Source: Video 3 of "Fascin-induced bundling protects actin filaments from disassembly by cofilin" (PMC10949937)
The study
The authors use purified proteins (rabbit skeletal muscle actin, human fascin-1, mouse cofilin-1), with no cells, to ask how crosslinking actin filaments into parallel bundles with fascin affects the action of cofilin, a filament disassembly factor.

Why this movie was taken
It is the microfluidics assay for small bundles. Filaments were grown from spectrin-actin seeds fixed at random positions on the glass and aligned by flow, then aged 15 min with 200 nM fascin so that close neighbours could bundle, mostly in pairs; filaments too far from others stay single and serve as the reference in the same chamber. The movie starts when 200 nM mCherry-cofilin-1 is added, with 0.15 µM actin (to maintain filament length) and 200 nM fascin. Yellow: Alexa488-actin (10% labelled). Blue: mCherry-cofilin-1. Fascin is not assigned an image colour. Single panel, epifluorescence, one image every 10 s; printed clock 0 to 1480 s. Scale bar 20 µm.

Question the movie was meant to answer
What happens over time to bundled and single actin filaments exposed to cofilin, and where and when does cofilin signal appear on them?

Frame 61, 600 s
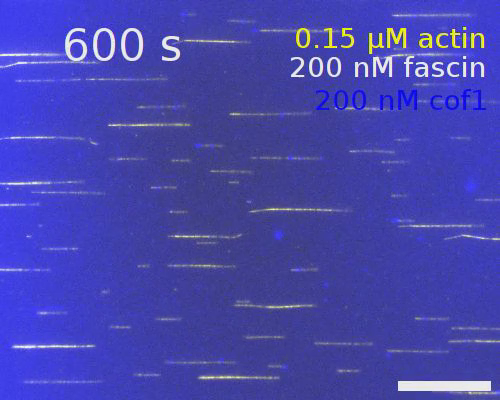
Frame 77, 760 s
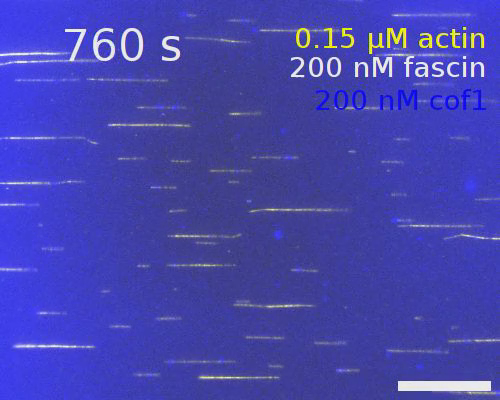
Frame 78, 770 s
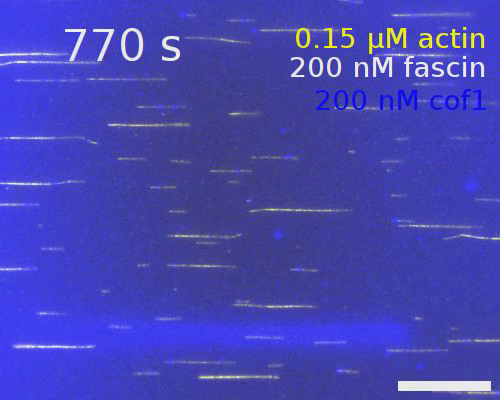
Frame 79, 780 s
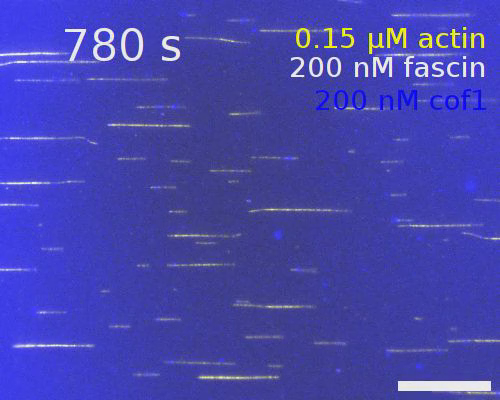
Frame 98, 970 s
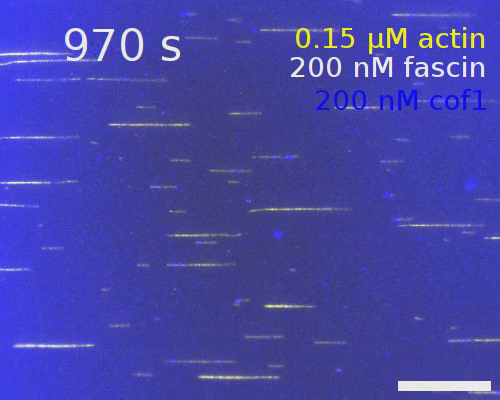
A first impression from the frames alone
Bundle partners appear to be severed at the same decorated place, suggesting cofilin on one filament promotes binding or cutting on its fascin-linked neighbour. Seen: each bundle carries one long-lived mCherry-cofilin domain, then loses most of its downstream actin in one interval at or near that domain. At 1480 s the 4 µm seed-side piece keeps its bundle-level brightness, so any second partner ended at nearly the same position. Established: a cofilin domain changes filament twist, and fascin links couple the twist of neighbours. Inference: if partners were cut independently, breaks should fall at different places and leave a seed-side piece with a brightness step. Coincident breaks suggest a domain on one filament favours a facing domain or a fast cut on the other. Fascin could also hold an already cut first piece until the second partner fails, but that alone does not place both cuts together. Only a few cases, and bundle size is inferred from brightness.

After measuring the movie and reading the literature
Bundled actin partners cut at one cofilin patch
One of the two reported bundle breaks removes both bundled actin filaments at about the same cofilin-coated spot, the other cuts only a single filament, and the proposed help between neighbouring filaments is already a main result of the source paper.

Two bundles were said to carry a single cofilin domain and then lose both fascin-linked partners at that place. The key test, doubled cofilin at the break, came out against it: the top-right domain peaks at 192 units, while domains on single filaments reach about 214-309. Uneven light and video compression make this weak. Break spacing against chance cannot be tested with so few cases.

The actin supports 1 of the 2 cases. Singles integrate to roughly 85-130 units and pairs to 210-250. At top-right, cofilin appears about 4 µm from the seed by 440-490 s and rises again beside the first spot after about 1000 s. Between 1460 and 1480 s everything downstream vanishes. The stub has 189 units against 214±3 before, and no one-filament tail longer than about 1 µm. Both partners probably end at nearly the same place. A caution: actin inside the domain had already nearly halved, more than decorated singles dim.

The below-centre case fails. At about 570 s a first event left about one filament at x=168-192. The domain grew on that stretch, and the break at about 1150-1160 s cut there; the brighter two-filament part lay 4-5 µm downstream and was carried away.

Across 12 loss events in 7 hand-picked bundles, 3 had readable bundle-level stubs: one stayed bright, one fell to single-filament level, one was intermediate. Coincidence is therefore not general here. Fascin also holds cut pieces in place, so a full break becomes visible only once both partners are cut nearby (inference); coincidence alone does not show cooperation.

The first half of the idea is a central result of the source paper. A cluster on one filament expels fascin locally (Figure 4) and raises initiation of a facing cluster on the partner, about 8-fold over single filaments and 48-fold over the first cluster; transmitted twist is proposed. Figures 5 and S7 show intensities above single clusters and stepwise drops. Clusters have no preferred site along pairs (Figure S4). The second half, faster cutting, is contradicted: severing rates match single filaments. Reviewers questioned only the twist mechanism.

A weak lead remains: the below-centre sequence resembles completion of route 1, whose final steps the authors never observed, but the exposed stretch is much longer and the filament layout is unresolved.

Verdict: 1 of 2 cases is real, its mechanism is untested in this movie, and the explanation is already published in the source paper.

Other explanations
1. Selection plus fascin holding: a bundle is seen to fragment only once both partners are cut near each other, so a coincident full break is expected without cooperativity. For: the y=305 stub drops to one-filament level and the y=265 stub drops partly, so partners are not always cut together. Against: does not account for the paper's intensities and rates. About 0.3 as the whole explanation of top-right.

2. First partner cut and lost earlier inside the domain, one filament cut at the end (partial or route-1-like severing). For: actin in the domain nearly halves before the break, and cofilin is never above single level. Against: decorated singles also dim. About 0.1.

3. One unusually bright filament at top-right. For: downstream is only about 1.5 singles. Against: stub about twice the singles. About 0.07.

4. Cofilin on one filament speeds cutting of its neighbour. Against: the paper's severing rates match single filaments. Not testable here. About 0.02.

5. Splice, focus or drift artefact: no duplicate frames. About 0.01.

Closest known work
PMC10949937 (source paper, opened) is the nearest: same system, same movie and the same hypothesis, with rates. It differs in finding help for cluster initiation only, not for cutting. Nothing of the first reader's claim is left as new.

PMC9068697 (opened, passages): cryo-ET of filopodia shows fascin-linked bundles switching to cofilin-decorated bundles with changed registry between neighbours and fascin displaced. It does not address paired severing sites in the passages read.

PMC11096848 (commentary on the source; tried, not in the open collection, so not read).

PMC4337605 and PMC11296705 (search abstracts only): pitch change propagates along one filament, not between filaments.

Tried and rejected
- First kymographs were placed 4-7 px too low because of the sheet's label band; redone at y=15 and y=265.
- Doubling of cofilin at top-right: no excess over single-filament domains. Went against the claim, though the test is weak.
- Stub test over 12 losses in 7 bundles: only 3 readable bundle-level stubs, giving 1 coincident, 1 stepped, 1 intermediate. The y=305 value before the break is noisy (±48), because the bundle moved.
- A statistic on partner break spacing was not attempted: too few cases and biased selection.
- V1/V2 as controls: geometry does not allow stub analysis.

